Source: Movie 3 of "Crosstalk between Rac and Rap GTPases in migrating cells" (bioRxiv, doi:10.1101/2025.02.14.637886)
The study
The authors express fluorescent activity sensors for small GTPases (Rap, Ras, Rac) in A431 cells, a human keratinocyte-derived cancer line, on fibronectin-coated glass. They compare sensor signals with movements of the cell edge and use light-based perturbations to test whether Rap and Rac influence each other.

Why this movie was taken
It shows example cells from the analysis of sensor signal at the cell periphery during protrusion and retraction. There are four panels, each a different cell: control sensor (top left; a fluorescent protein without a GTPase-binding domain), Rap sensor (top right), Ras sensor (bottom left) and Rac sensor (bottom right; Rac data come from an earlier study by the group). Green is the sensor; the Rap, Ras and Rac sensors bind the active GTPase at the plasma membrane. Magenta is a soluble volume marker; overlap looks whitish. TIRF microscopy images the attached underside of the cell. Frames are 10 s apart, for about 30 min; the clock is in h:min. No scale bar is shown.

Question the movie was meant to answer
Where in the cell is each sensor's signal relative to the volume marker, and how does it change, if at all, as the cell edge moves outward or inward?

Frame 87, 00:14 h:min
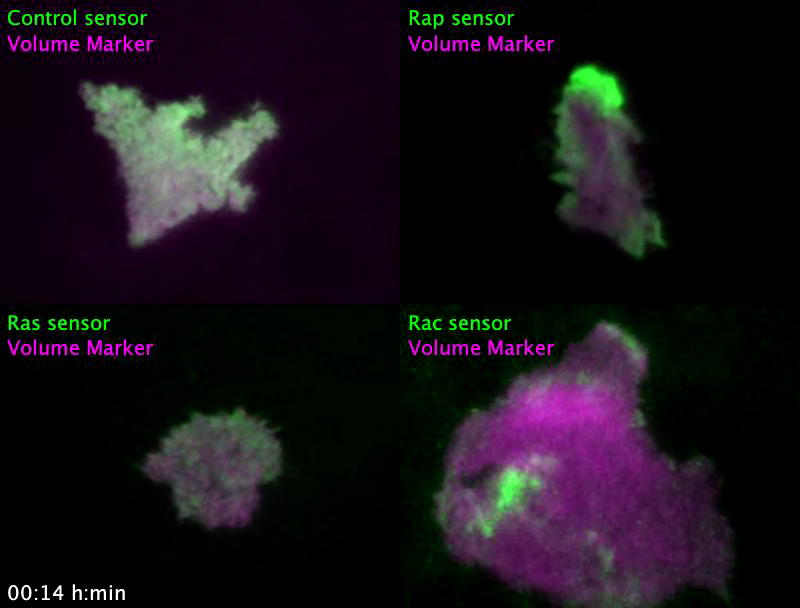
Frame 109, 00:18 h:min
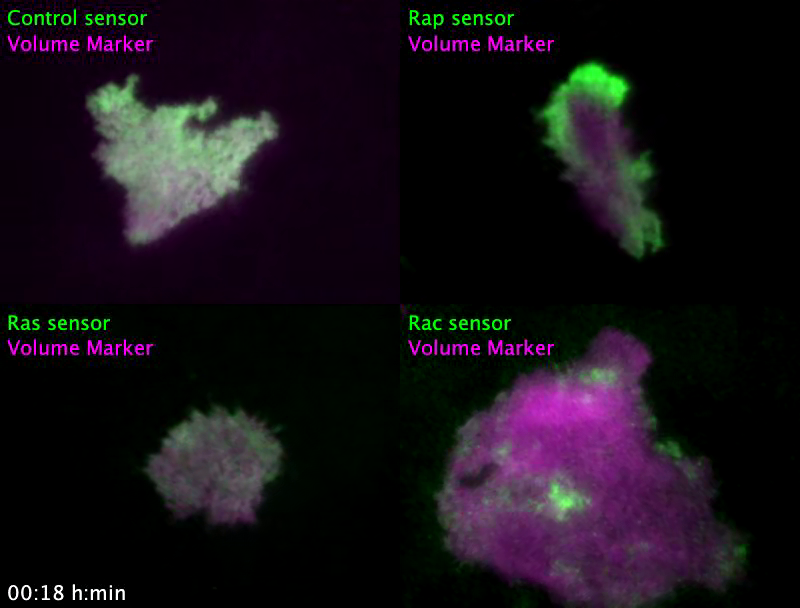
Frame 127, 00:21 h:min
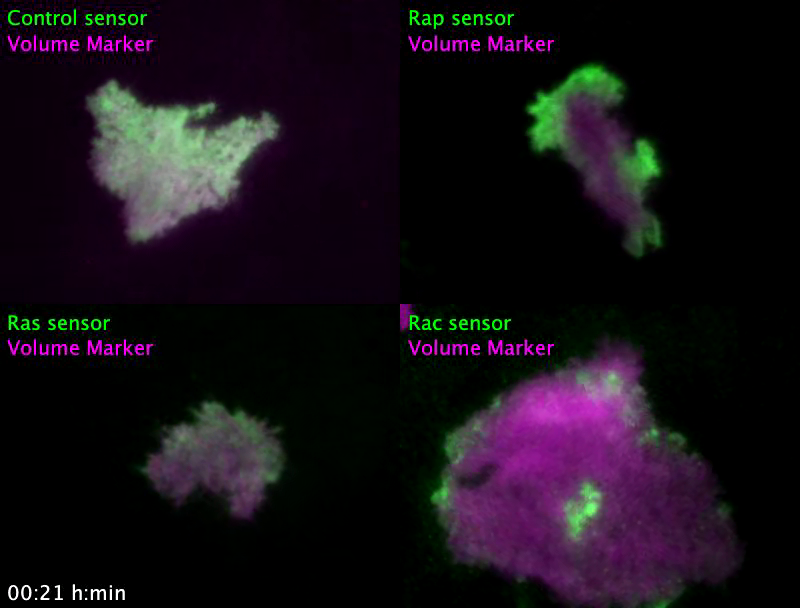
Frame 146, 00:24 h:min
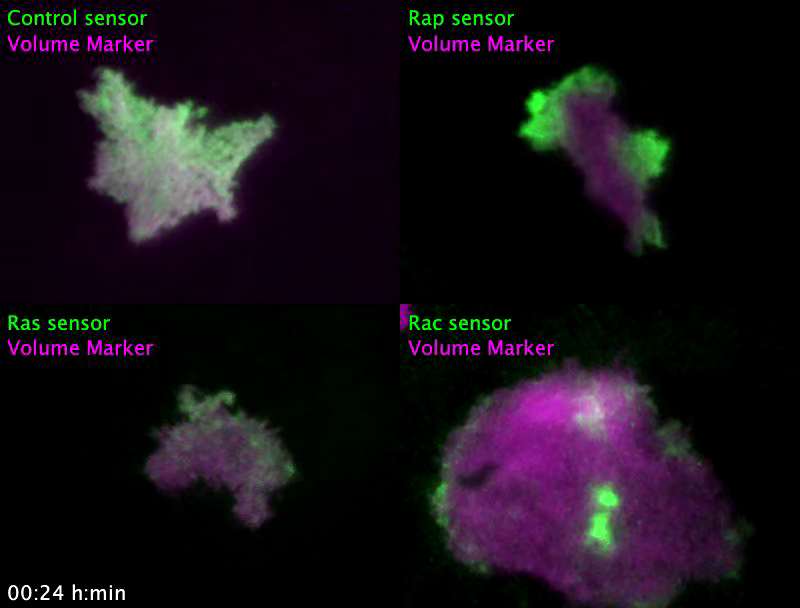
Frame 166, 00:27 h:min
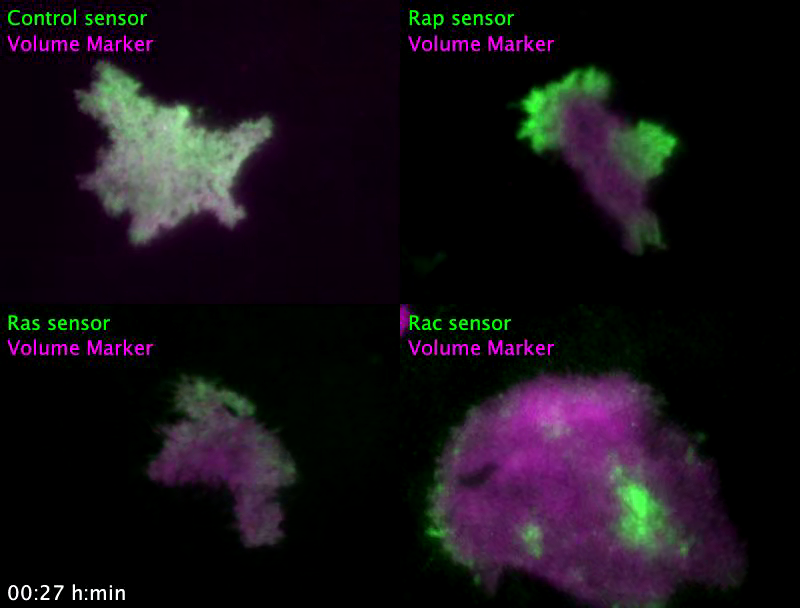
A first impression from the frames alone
Successive basal Rac bursts follow one slow, ordered track away from the slit. The notes describe separate bursts, re-ignitions and merging bands. Read in order across the contact sheets, the main patch (frames 87, 98, 103, 109, 123, 139, 146, 159, 169, 180) moves almost steadily in one direction over about 15 min, although it dims, fragments and revives on the way. By frame 180 weak foci reappear near the slit, where the track began. Inference: fast ignition and fading may ride on a slow carrier, such as a drifting region of high excitability, a moving refractory trough or a slowly moving activator, so the re-ignitions would not be random. Known excitable waves usually travel faster and more continuously than this. Only one full sweep is seen.

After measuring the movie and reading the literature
One slow Rac wave crosses a cell underside
On the underside of one cell, a single patch of active Rac crept sideways without a break, about 15 micrometres in 8 minutes before it met a second front. It looks like a slow travelling wave rather than a string of separate bursts, and similar slow waves of related molecules are already in print.

Two tests limit this finding. A search for a refractory wake, which an excitable wave should leave, found none: signal behind the patch was higher than ahead of it. And whether the sweep recurs could not be tested, because only one Rac cell was filmed long enough.

What is seen is clear. Under the body of that one cell, active Rac appears beside a slit that excludes the volume marker and later lies well to the right. The slit stays put, so the cell and stage are not carrying it. The stills suggested a series of bursts; the kymograph shows one band. With a strict overlap score the patch is one object from frame 106 to 180 at four thresholds. It dims near frame 133 but never goes out. Each spot is lit for about 2 minutes.

The patch covers 87 px over frames 103-175, but a second front from the upper edge joins it near frame 154. Before that it moves about 15 um in 8 minutes, near 2 um/min (scale by eye). Its start is less certain: the rim of a burst near the slit separates, yet at high threshold it looks like a new focus.

Of nine listed basal events, only one makes this sweep, and another patch moves the opposite way. There is no fixed track, and a hidden slow carrier is not needed, though an unimaged activator moving with the patch is not excluded. Nor is the speed unusual: ventral actin waves in U2OS average 1.61 um/min.

The cause is untested. An excitable Rac wave and a moving ventral actin structure both fit. The volume marker rises about 13% with the patch, so membrane height or thickness may change; bleed-through alone seems too small.

Of five other movies, two have a Rac sensor. Movie 5 shows a burst that stays put in a three-minute film, and Movie 4 mostly edge signal. Neither repeats or refutes the sweep.

Fig. 2j, the only source figure of this experiment, shows basal patches and an uncommented inward streak, but not the main track. The text and supplement passages read describe no basal Rac wave. Related ventral waves involving actin, Rac1 or RhoA are in print. What is left is a live Rac-sensor example in one A431 cell. Longer films of several cells, with actin, would decide.

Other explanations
(1) A moving ventral actin structure (rosette, podosome-like ring, macropinocytic cup) that carries active Rac: about 30%, not separable without actin, and itself often described as a wave. For: volume marker rises about 13% with the patch and decays more slowly, so membrane height or thickness may change.
(2) Separate ignitions guided by a hidden slow carrier (first reader): about 10%. For: beads, brightness changes, a new focus at high threshold at the start, no refractory wake. Against: unbroken overlap, and another patch that moves the opposite way. A slow, unimaged activator moving with the patch cannot be excluded.
(3) TIRF proximity or bleed-through alone: about 5%. Volume and Rac are correlated with lag 0 (r 0.65), which is what bleed-through would give, but the rise is small, decays more slowly, and the bright Rac edge is dim in volume (thin edge confounds this).
(4) Stage, cell or stabiliser drift: under 2%.

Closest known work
Nearest: PMC3206032 (opened, passages), ventral F-actin waves in U2OS by TIRF, 1.61+/-1.06 um/min, lifetimes defined as 1-15 min. Same: ventral, independent of the edge, spots and fronts, same speed range. Differs: actin and integrin, no Rac sensor, another cell line. It contradicts the claim that known waves usually travel faster.
PMC7380942 (opened, passages): slow front-to-rear Rac1/RhoA waves; RhoA live, Rac1 in fixed cells.
PMC4370635 (opened, passages): outward-growing ventral rosettes with Rac1 in breast cancer cells after EGF, active ARF6 or active Rac1.
PMC12273633 (opened, passages): moving ventral actin rings and patches after PAK inhibition.
PMC10724141 (opened, passages): source of the Rac data, edge coupling.
Left as new: live Rac-sensor signal, in one A431 cell without a described stimulus, moving as a basal patch.

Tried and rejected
Against my reading: no refractory wake. The burst-to-patch link is clear only at thresholds 30-40. My first overlap score (at least 0.70) divided by the smaller object and used dilation, so it was lenient; the strict score replaces it. At threshold 20 it fell to 0.41. The elsewhere strip reached 84, so my earlier 'at least twice background' is withdrawn. After about frame 154 the two fronts cannot be told apart, so the 3.9 um/min late speed is not a clean wave speed. Rejected: stage drift; a single preferred direction. Not used: panel interior scores (early control mask failed, Rap panel includes edge); Movie 4 interior score; near-slit volume lag, at the edge of its window; 7-point rank order. Not run: randomised ignition sites, since the sweep is one object and gives too few independent ignitions. Cannot be run: repeat sweeps (film too short), actin/PIP3/GEF. Clipping affects 1-6% of window pixels, so peaks are lower bounds.

